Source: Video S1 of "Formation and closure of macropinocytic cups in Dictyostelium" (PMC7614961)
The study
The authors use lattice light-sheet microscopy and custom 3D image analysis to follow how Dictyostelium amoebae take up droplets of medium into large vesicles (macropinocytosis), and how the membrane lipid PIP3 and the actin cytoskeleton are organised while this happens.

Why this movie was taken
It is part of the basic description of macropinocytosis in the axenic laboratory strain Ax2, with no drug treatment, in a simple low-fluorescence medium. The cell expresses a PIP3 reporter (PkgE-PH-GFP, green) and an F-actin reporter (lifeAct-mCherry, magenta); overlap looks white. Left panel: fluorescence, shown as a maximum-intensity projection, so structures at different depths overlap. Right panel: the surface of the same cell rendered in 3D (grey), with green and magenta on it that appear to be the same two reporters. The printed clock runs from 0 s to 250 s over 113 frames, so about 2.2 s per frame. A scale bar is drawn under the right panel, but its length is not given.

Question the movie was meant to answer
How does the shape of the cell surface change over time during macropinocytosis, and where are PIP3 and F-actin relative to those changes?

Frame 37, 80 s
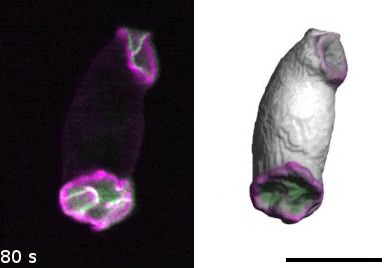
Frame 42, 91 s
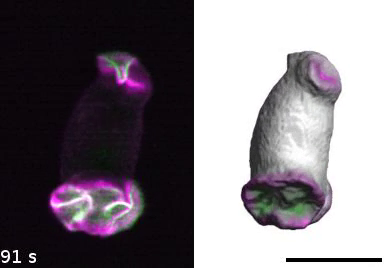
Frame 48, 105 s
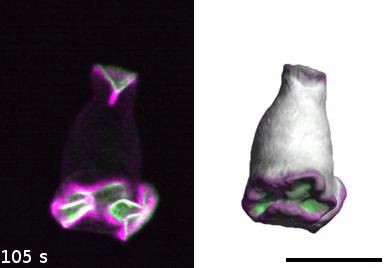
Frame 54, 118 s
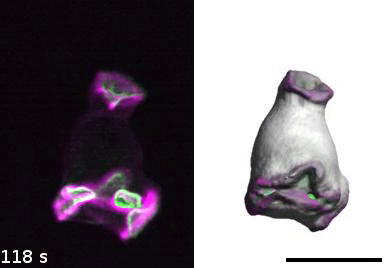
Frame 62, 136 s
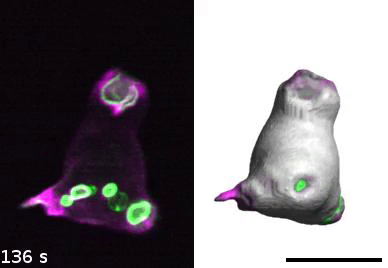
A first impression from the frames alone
One broad cup is partitioned by internal ridges into at least five PIP3-ringed compartments. Seen: ridges carrying both PIP3 and F-actin persist inside the open cup from about 80 s. The lips constrict into lobes by 105 s, and by 127-136 s several separate PIP3 rings replace the cavity. Ridge positions at 91-105 s roughly match the later boundaries between compartments. Inference: wall folds made long before closure may set how many vesicles form and how large they are. A lip-only closure model does not predict this. Closure of a Dictyostelium cup into more than one vesicle may be known, but early ridges predicting the split would be a more specific claim.

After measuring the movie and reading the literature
A lobed amoeba cup closes into several vesicles
One wide drinking cup on an amoeba folds into lobes and closes within about 15 seconds into at least five ringed compartments, which the source paper already describes as "complex" closure; whether folds seen earlier decide where it divides is not established, because the tests made here disagree.

What could not be tested comes first. This movie is one cup in projection, without a fluid dye or depth data, so separate lumens, and the claim that early ridges set vesicle number or size, stay unproved. The tests of early ridges disagree.

The division itself is real. The broad cup at the lower end of the cell widens until about 105 s and then closes into several PIP3-ringed compartments. Five unequal rings are stable at 129-132 s, with a faint sixth patch. The centre ring is complete in projection at 118-120 s and the rest by 125-132 s; the centre ring dims first. That suggests separate vesicles, but in Video S5 chambers still joined by necks also seem to dim unevenly, so it is not proof.

The lines inside the cup carry both PIP3 and F-actin. Kymographs show them ending as walls of the rings, not as partitions across one cavity; on the left, three arcs persist to about 114 s, the lowest merges away, and two remain as the sides of one ring.

Do early lines foretell the split? Against: a rigid match to the final pattern does no better than a left-right mirror through 105 s, is modestly better at 109-114 s and is clear from 118 s. For: with deformation allowed, 59-74% of ridge pixels from 87-105 s land on final walls, against 41-43% of other cup pixels. Against again: the same tracking in Video S4 gives the opposite sign. Tracking also favours bright lines. In Video S7 a fold bounds a small lobe 10-15 s before it pinches off, but the rest then closes as one vesicle. Fold bias is therefore possible, not shown.

The best-supported account is lobed closure. The rendered lips approach each other in the middle and leave separate openings that shut. Clear multi-chamber division occurs in two of five other movies opened, S4 and S5, and partly in S7. Cause is inferred: lip contact, wall delamination (Fig 4C) and base closure may all contribute.

The source paper reports this as complex closure, with lobes, overlapping arcs and several macropinosomes (Fig S1); Fig 1A shows this same cup. Its model does not account for such cups. Earlier work reports cup splitting, and a simulation reproduces it. Only the fold-bias question remains, and it needs raw 3D data from many cups.

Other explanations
(1) Early wall folds bias or set how the cup divides, about 15%. For: ridge pixels track to final walls more than other cup pixels in this movie (59-74% vs 41-43%); in S7 a W-shaped fold bounds a small lobe 10-15 s before it pinches off; in S4 a rim fold precedes a split by a few frames. Against: mirror image scores as high through 105 s; one arc merges away; the tracking result reverses in S4; the S7 fold is gone in the later large vesicle.
(2) Some neighbouring rings stay connected by necks or tethers, about 25% for at least one pair, not exclusive of the main reading. For: necked chambers in S5, tethers of 10 s or more in the text. Against: rings move apart by frame 64.
(3) Base closure or delamination contributes, about 20%, mainly for the centre ring, which completes first. For: the paper shows delamination during complex closure (Fig 4C; S7). Not measured here.
(4) Several independent cups overlapping in projection, about 5%. Against: one continuous rim in the rendering at 80-105 s.

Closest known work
NEAREST: PMC7614961 (source, opened): same lobed closure, same arcs, same multiple vesicles. Left as new: only the untested idea that fold layout biases the division.
PMC7616836 (review, passages read): cups split and fuse, most close to release 'one or several macropinosomes'; no ridge claim.
PMC5154761 (passages read): light-sheet Ax2, 62% of cups (n=152) arise by splitting of existing cups, including fragmentation into daughter cups; open cups rather than sealed vesicles.
PMC8560551 (passages read): simulation of patch splitting with undulating rims and fragmenting cups; a possible source of lobing, not a test of folds.
PMC8355319 (only the search excerpt seen): macropinosomes from colliding ruffles.

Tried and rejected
Threshold counts of components and holes were unstable (0-8 holes) because rings touch, so were not used. The scale-bar measurement failed because the dark span ran into the fluorescence panel, so no micron sizes are given. The rigid match is a weak test: the left-right mirror ties it because the cup has two roughly symmetrical groups, and in S4 the true map leads its mirrors slightly at frame 26 (0.38 vs 0.36), loses at frames 28-30, then leads from frame 31. The optical-flow test is biased towards bright lines and its S4 comparison has few non-ridge pixels (316-499), so neither sign is decisive. My first reading, that early correspondence is simply absent, was withdrawn because of a check.

